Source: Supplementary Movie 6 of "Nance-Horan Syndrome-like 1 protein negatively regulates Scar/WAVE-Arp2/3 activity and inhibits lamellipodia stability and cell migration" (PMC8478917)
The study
The authors ask what NHSL1 (Nance-Horan Syndrome-like 1), a poorly studied protein, does in migrating cells, and how it relates to Rac, the Scar/WAVE complex and Arp2/3, which drive actin assembly in lamellipodia (thin, sheet-like protrusions).

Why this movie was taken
It compares where NHSL1 and two components of the Scar/WAVE complex are found in living cells. B16-F1 mouse melanoma cells, which make large lamellipodia, were plated on laminin. Left panels: NHSL1-EGFP. Right panels: the same cell, showing mScarlet-I-tagged Abi1 (top row) or Nap1 (bottom row). Both channels are shown in greyscale; brighter means more tagged protein signal. Wide-field time-lapse, one frame every 10 s; printed clock (min:s) from 00:00 to 08:40. The bottom panels are black by the last frame. Scale bar 20 µm.

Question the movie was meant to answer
Where in the cell are NHSL1 and each Scar/WAVE component found over time, and how do their distributions compare?

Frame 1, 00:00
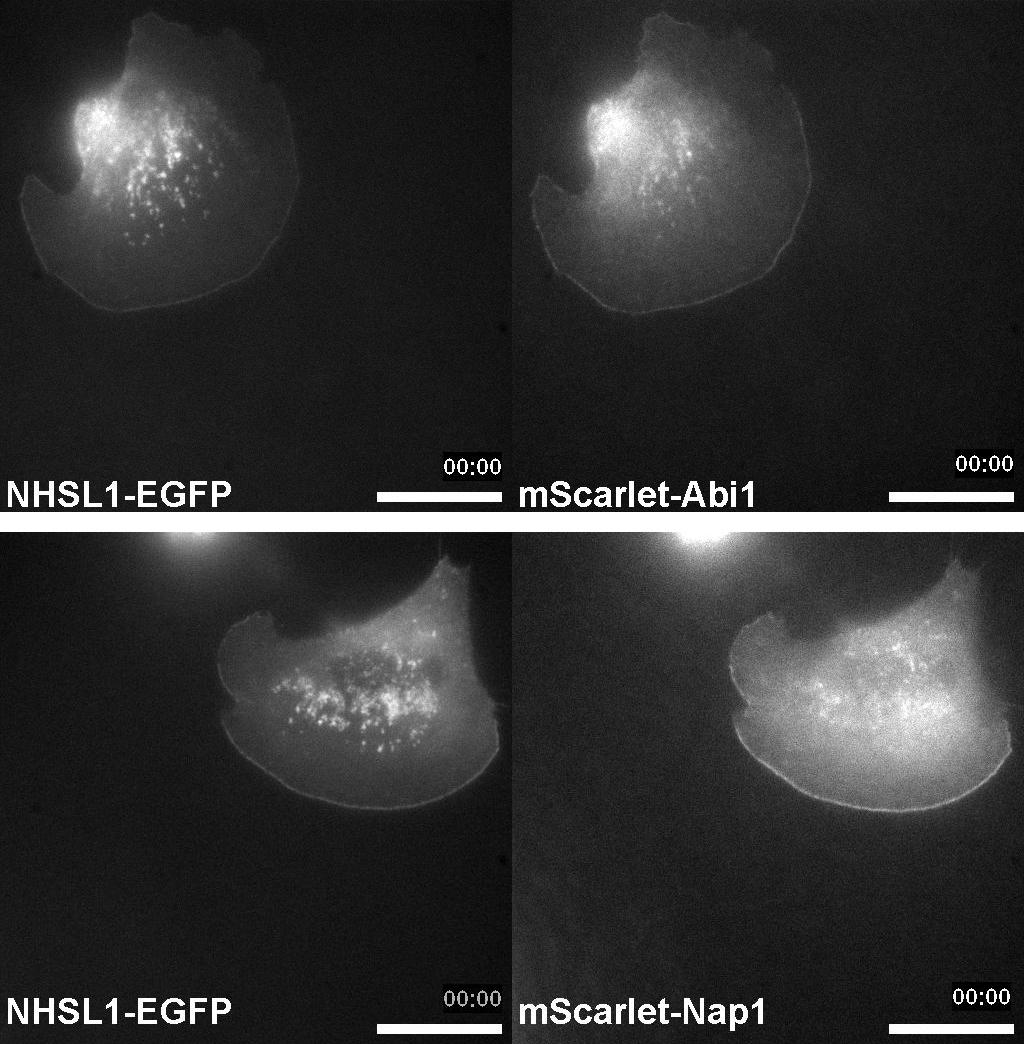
Both melanoma cells are already polarised on laminin, each spreading a broad, thin lamellipodium away from a thicker cell body. In such sheets, active Rac is known to recruit and switch on the Scar/WAVE complex at the membrane. The complex then activates Arp2/3, which nucleates branched actin whose growth pushes the edge forward. Abi1 and Nap1 are two subunits of that complex, so each reports where the machinery sits, and the movie asks whether NHSL1 shares that place and keeps it as the edge moves.

At this moment, NHSL1 lines the convex front of both cells as a thin, continuous rim, and Abi1 or Nap1 traces the same contour. The rim fades along the concave sides and the lower cell's tapered tail, which suggests recruitment to protrusive membrane rather than uniform membrane coating. NHSL1 also fills many bright puncta around the cell centre, probably vesicles. Abi1 and Nap1 show weaker spots in similar regions, though spectral bleed-through could contribute. The hazy brightness of the upper cell's body mostly reflects thickness in wide-field imaging. A shared rim shows co-localisation at this resolution, not binding, and cannot say whether NHSL1 promotes or restrains Scar/WAVE; one frame also cannot show whether the edges are advancing.

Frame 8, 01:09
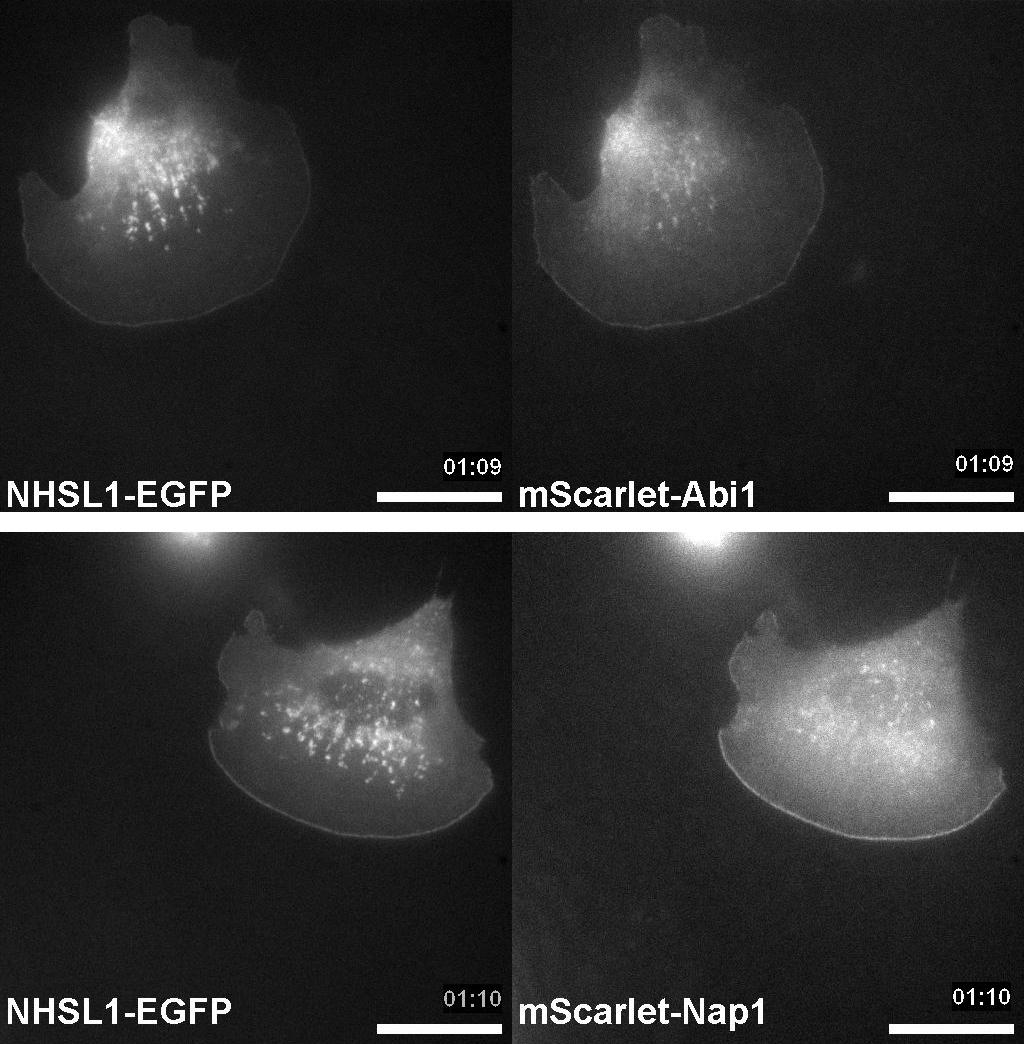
Both cells are crawling: actin assembly is probably pushing their fronts outward while the rears are drawn in. The lower cell's front advances about 4–5 µm in 70 s and the upper cell's roughly 3 µm. NHSL1 stays on these moving edges together with Nap1 or Abi1, so the shared rim is sustained through protrusion.

The lower cell's tail shortens by about 6 µm and leaves a thin strand, probably a retraction fibre still stuck to laminin. Its nuclear shadow and NHSL1 puncta move forward too, so the whole body translocates, likely helped by rear contraction. In the upper cell, the thin rear sheet beside the tail draws in while the tail tip itself holds.

The side lobe gives a useful contrast. Its edge stops advancing and becomes irregular, its tip narrows to a knob, and its Nap1 rim dims with little NHSL1 left, while the main front keeps both. Rim recruitment therefore tracks protrusion, without showing which controls which. Some Nap1 spots near the nucleus are not the brightest in NHSL1, which makes bleed-through alone less likely.

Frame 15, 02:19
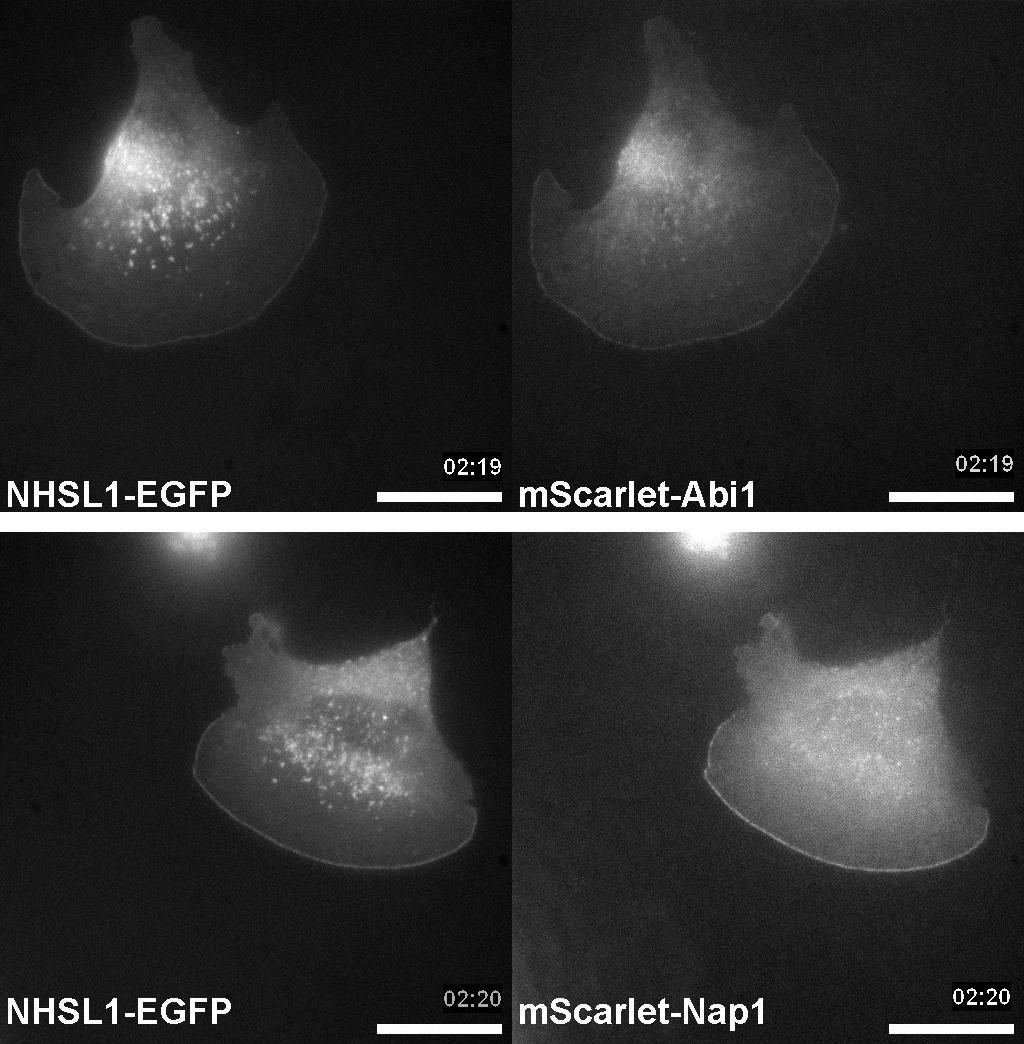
Both cells keep crawling, but the coupling between front and rear differs. The lower cell moves almost as a unit: its front advances about 5 µm and bears toward the side-lobe flank, while the opposite corner and the tail draw in. The upper cell's front gains roughly 3 µm while its tail tip stays put. Its rear margins cave in on both sides of the tail, probably because contraction pulls the body forward against adhesions that still hold on laminin.

NHSL1 remains with Nap1 or Abi1 on the advancing edges. The lower cell's side lobe, now ragged and shrinking, has lost its visible Nap1 rim and shows no clear NHSL1 rim, strengthening the link between rim recruitment and protrusion.

On the upper cell's front, NHSL1 is as bright as at the start, whereas Abi1 has dimmed across the whole cell by about a fifth, so bleaching is a likelier cause than local loss of recruitment. Abi1 spots have weakened by about a third while NHSL1 puncta hardly changed, so bleed-through from NHSL1 cannot supply all of the Abi1 spot signal. Most of the spots that remain still sit on NHSL1 puncta.

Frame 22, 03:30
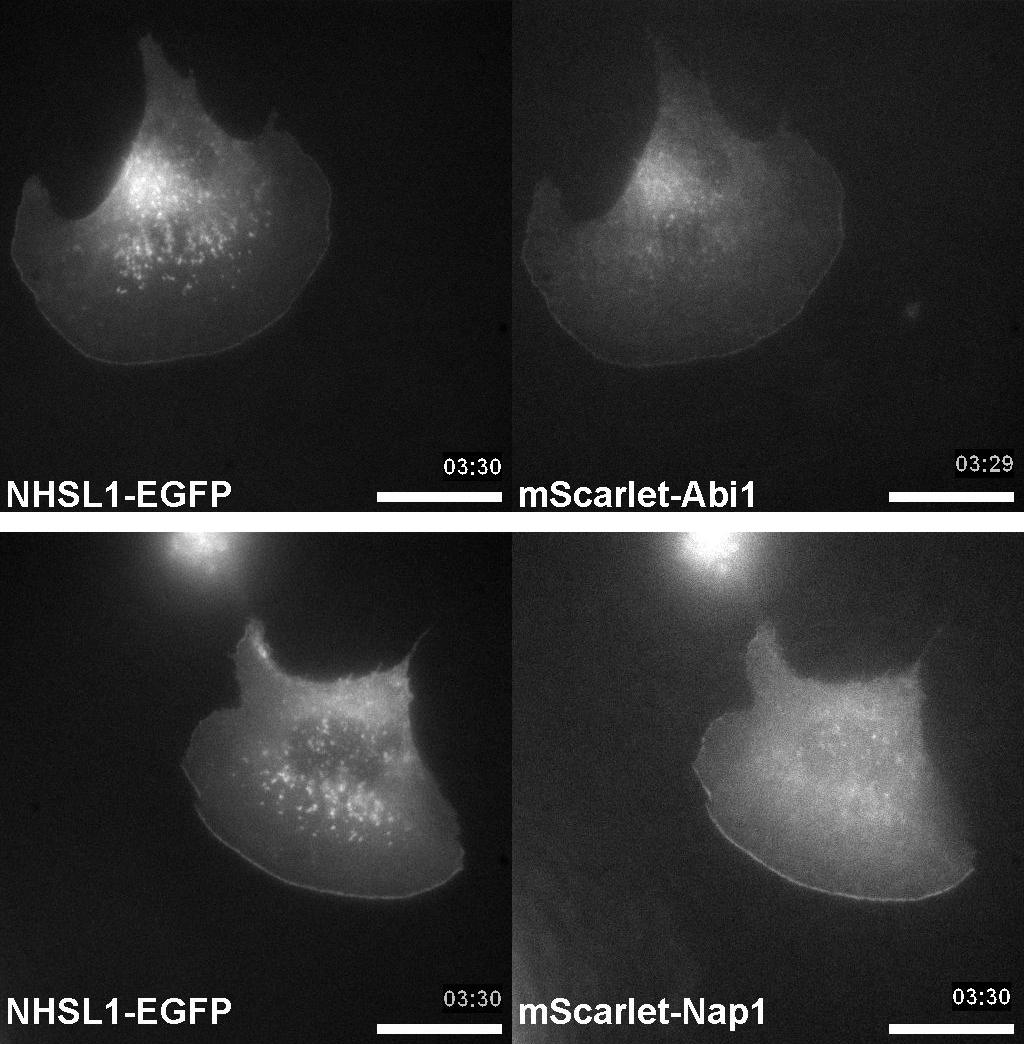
Rear release has now joined front protrusion in the upper cell. Its tail, held in place earlier, narrows to a point and slides forward about 3 µm, matching the front's gain, and its puncta advance too. Contraction has probably broken some laminin adhesions, letting the body catch up.

The lower cell's front moves 4–5 µm while its rear corner withdraws, drawing the short strand into a longer, thin retraction fibre. Its flank swells beside the shrinking side lobe, carrying a rim of both proteins until about 03:10, and a small notch marks where that edge lags. The lobe itself stops shrinking at about 03:20, and by 03:30 NHSL1 and Nap1 faintly outline its outer side together. Both may be returning as inward movement ends.

NHSL1 and Nap1 stay together on the main front as it advances, and NHSL1 with dimmer Abi1 persists on the upper cell's front, so the shared localisation is maintained through continued crawling. A bright NHSL1 streak forms in the lobe's stalk by about 02:40. Nap1 brightens there too at first, but afterwards only weakly while NHSL1 stays bright; thickness alone is therefore unlikely, but its identity is unclear.

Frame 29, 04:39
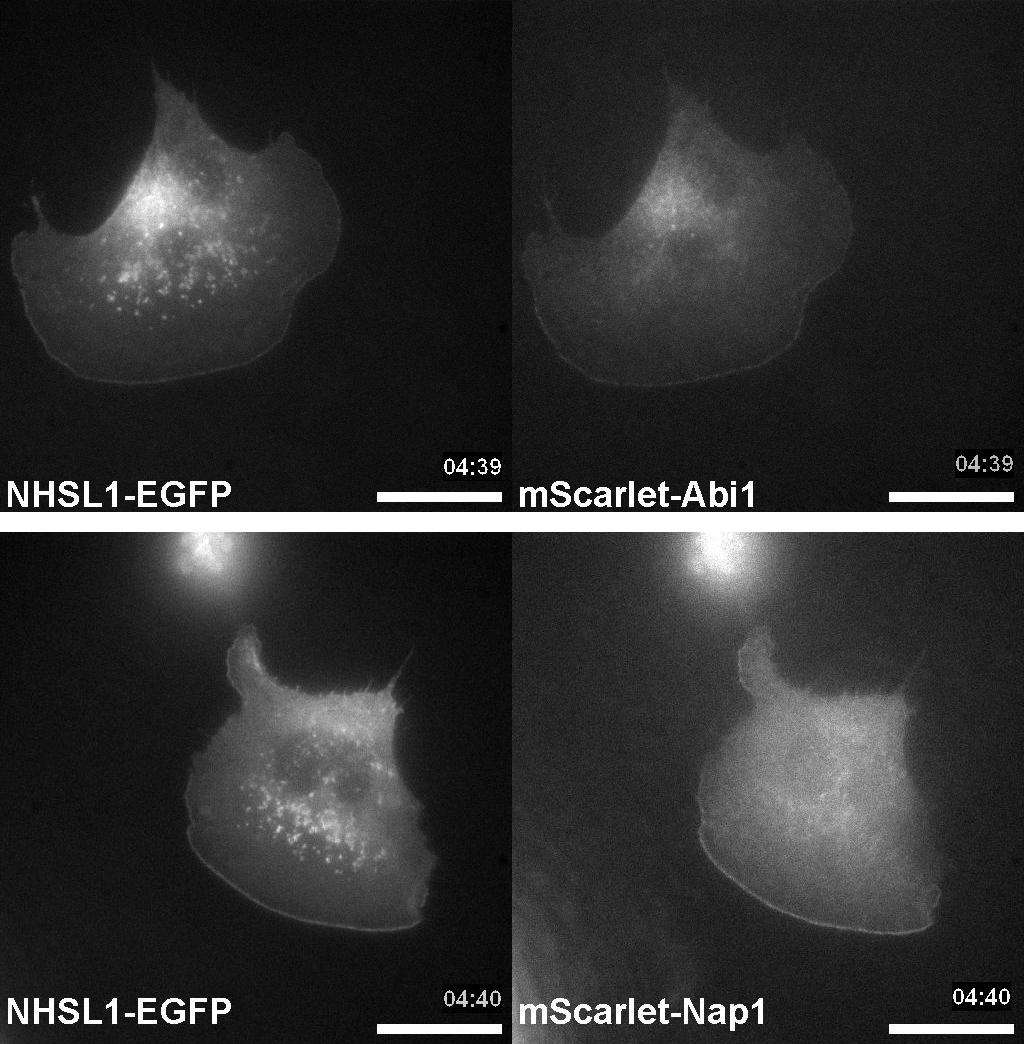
Protrusion is becoming uneven along the fronts, while both rears continue to release. The upper cell's main front gains about 3 µm and its side flank 1–2 µm, but the stretch between them gains only about 1 µm, denting clearly by about 04:20 and splitting the sheet into two lobes. NHSL1 and Abi1 still trace the dent as well as both lobes, so this stretch slows without visibly losing the rim; weaker actin assembly, local adhesion or contraction could each hold it back.

The upper cell's tail moves in about 5 µm, now outpacing the front, and one side horn collapses to a thin retraction fibre, consistent with contraction breaking laminin adhesions.

The lower cell turns as well as crawls: its front advances about 5 µm, while one front corner withdraws by a similar distance and turns ragged. On the opposite side, two neighbouring edges swap behaviour. The swollen flank reverses and loses its clear rim along its rear part, while the side lobe's outer edge, bare when it was shrinking, regains NHSL1 and Nap1 together by about 03:50 and pushes out by roughly 1 µm. Both proteins therefore leave and return with the direction of edge movement, which favours reversible recruitment over permanent loss. NHSL1 and Nap1 remain strongest together along the smooth, advancing front. Two dark areas now stand out behind the NHSL1 puncta, suggesting a lobed nucleus or two nuclei.

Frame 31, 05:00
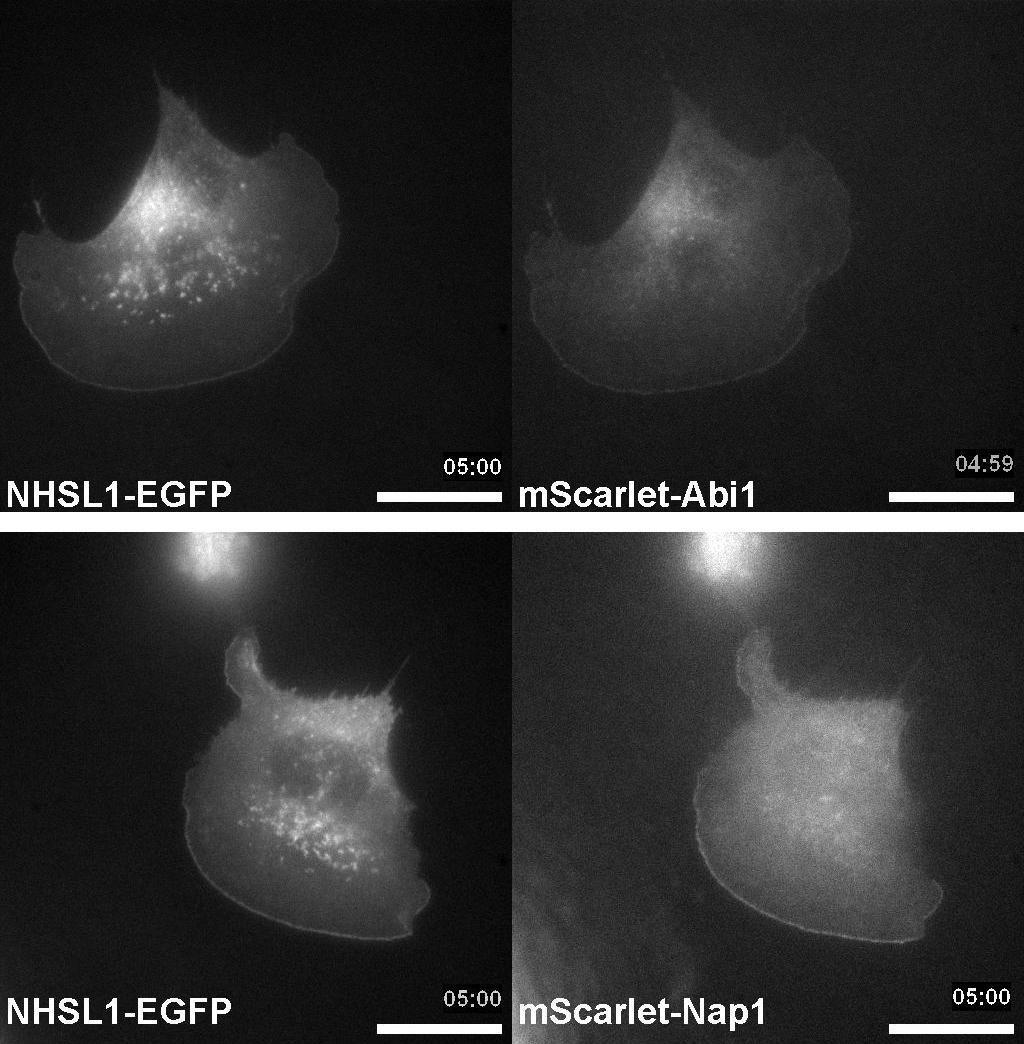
Protrusion is becoming concentrated in each cell's main front. In 20 s, both main fronts advance by roughly 1 µm, while the upper cell's side flank stops gaining and may draw in slightly. Its dent persists, so the two lobes no longer advance together. A second NHSL1 line runs just behind the dent, with Abi1 faintly on it too; it could be a small membrane fold or overlapping lobe edge that keeps both proteins. NHSL1 and Abi1 still line the main front weakly.

The lower cell's ragged corner reorganises: the flank behind it and the corner tip each withdraw about 2 µm, but the stretch between them holds and rounds into a small lobe. NHSL1 and Nap1 both outline this lobe faintly, suggesting that Scar/WAVE-driven actin assembly, or simply firmer adhesion, resists retraction there. Its outward gain is too slight to show renewed protrusion. On the cell's other side, the older side lobe also keeps its regained outline of both proteins. The smooth main front keeps the stronger shared rim.

Both rears draw in by about 1–2 µm, keeping pace with the fronts.

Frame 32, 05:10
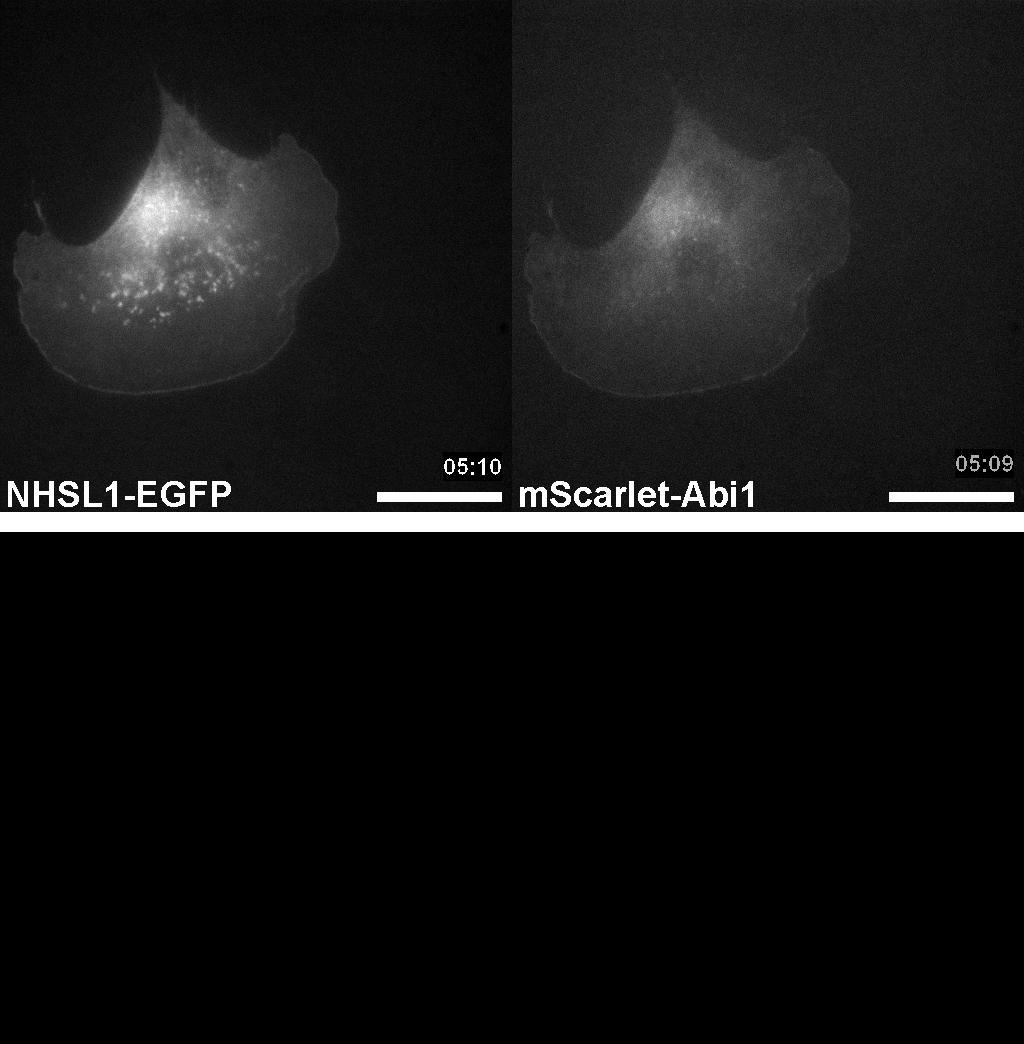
The upper cell keeps pushing its main front outward, probably by continued branched actin assembly. The front gains roughly 0.5 µm in 10 s, about the pace of the previous interval, while the side flank stays almost still. The dent between them persists, so the two parts of the sheet remain out of step. NHSL1 and Abi1 both still trace the main front weakly, and NHSL1 puncta stay clustered around the nucleus. The tail and side retraction fibre hardly move, as expected if rear release is slow or intermittent on this timescale.

The lower recording ends here: both channels go black at once, neighbouring cell included, so this is not cell death or loss of NHSL1 or Nap1. The Nap1 comparison therefore rests on the first five minutes, when it shared the advancing rim with NHSL1 through to its last frame. Whether that cell's small corner lobe would have protruded again remains unknown.

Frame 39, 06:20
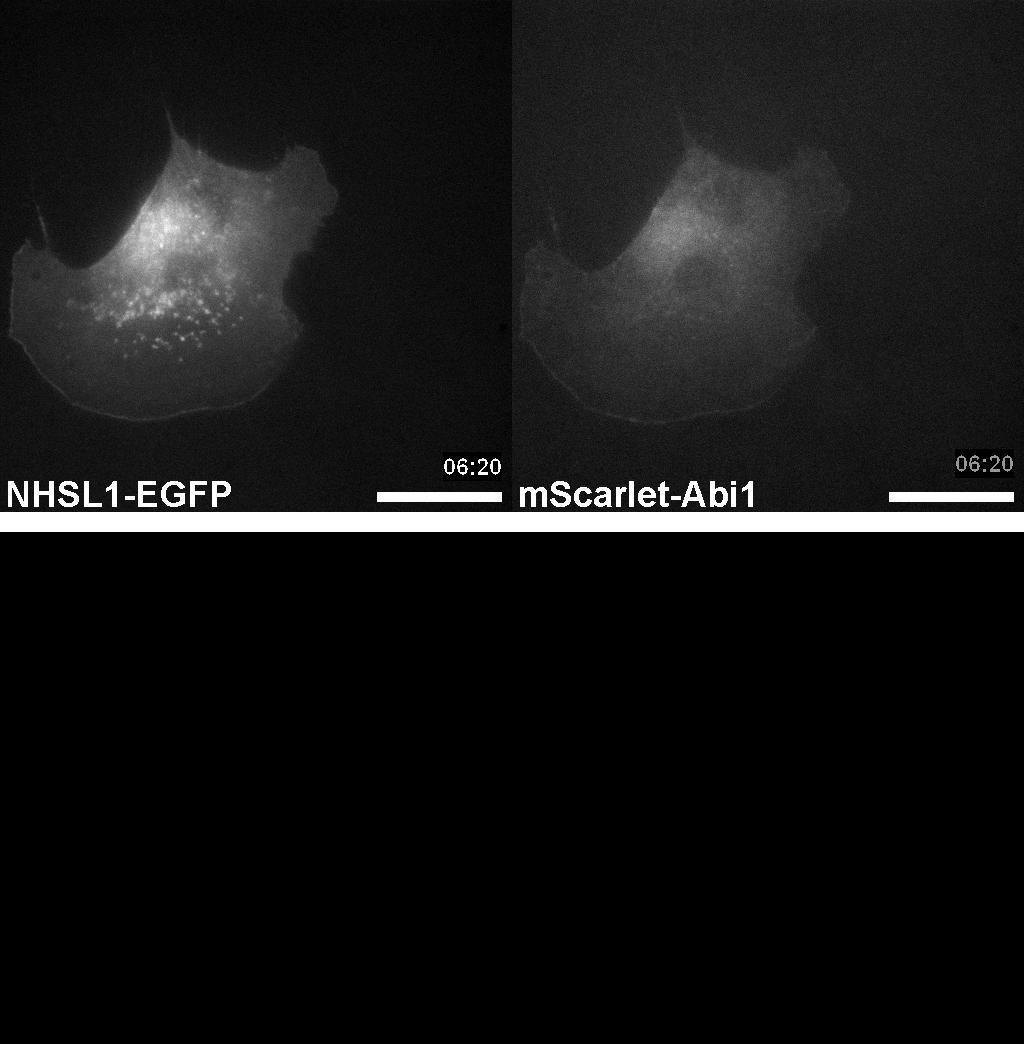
The upper cell is concentrating protrusion in its main front and giving up the side flank. The front advances about 4 µm, and the nuclear shadow and NHSL1 puncta move forward by a similar distance, so the whole cell body translocates. The tail also draws in by roughly 4–5 µm, leaving a thin strand, probably a retraction fibre; this suggests that contraction has again released part of the rear.

The dent between the lobes deepens first. From about 05:40 the flank turns angular and ragged, and its side facing the dent withdraws by up to about 5 µm while its outer tip nearly holds, perhaps by adhesion.

NHSL1 and Abi1 both traced the flank at 05:10. On the side facing the dent, Abi1 fades first and NHSL1 is no longer clear by about 05:40, as that edge starts to withdraw; the NHSL1 line behind the dent then breaks up. The outer tip, which holds, keeps a faint NHSL1 outline with traces of Abi1 to about 06:10, and both still line the advancing front. Bleaching alone should not favour one edge, so local loss from the retracting edge is likely. The earlier disappearance of Abi1 may reflect only its dimmer signal, and the timing does not show whether loss causes or follows retraction.

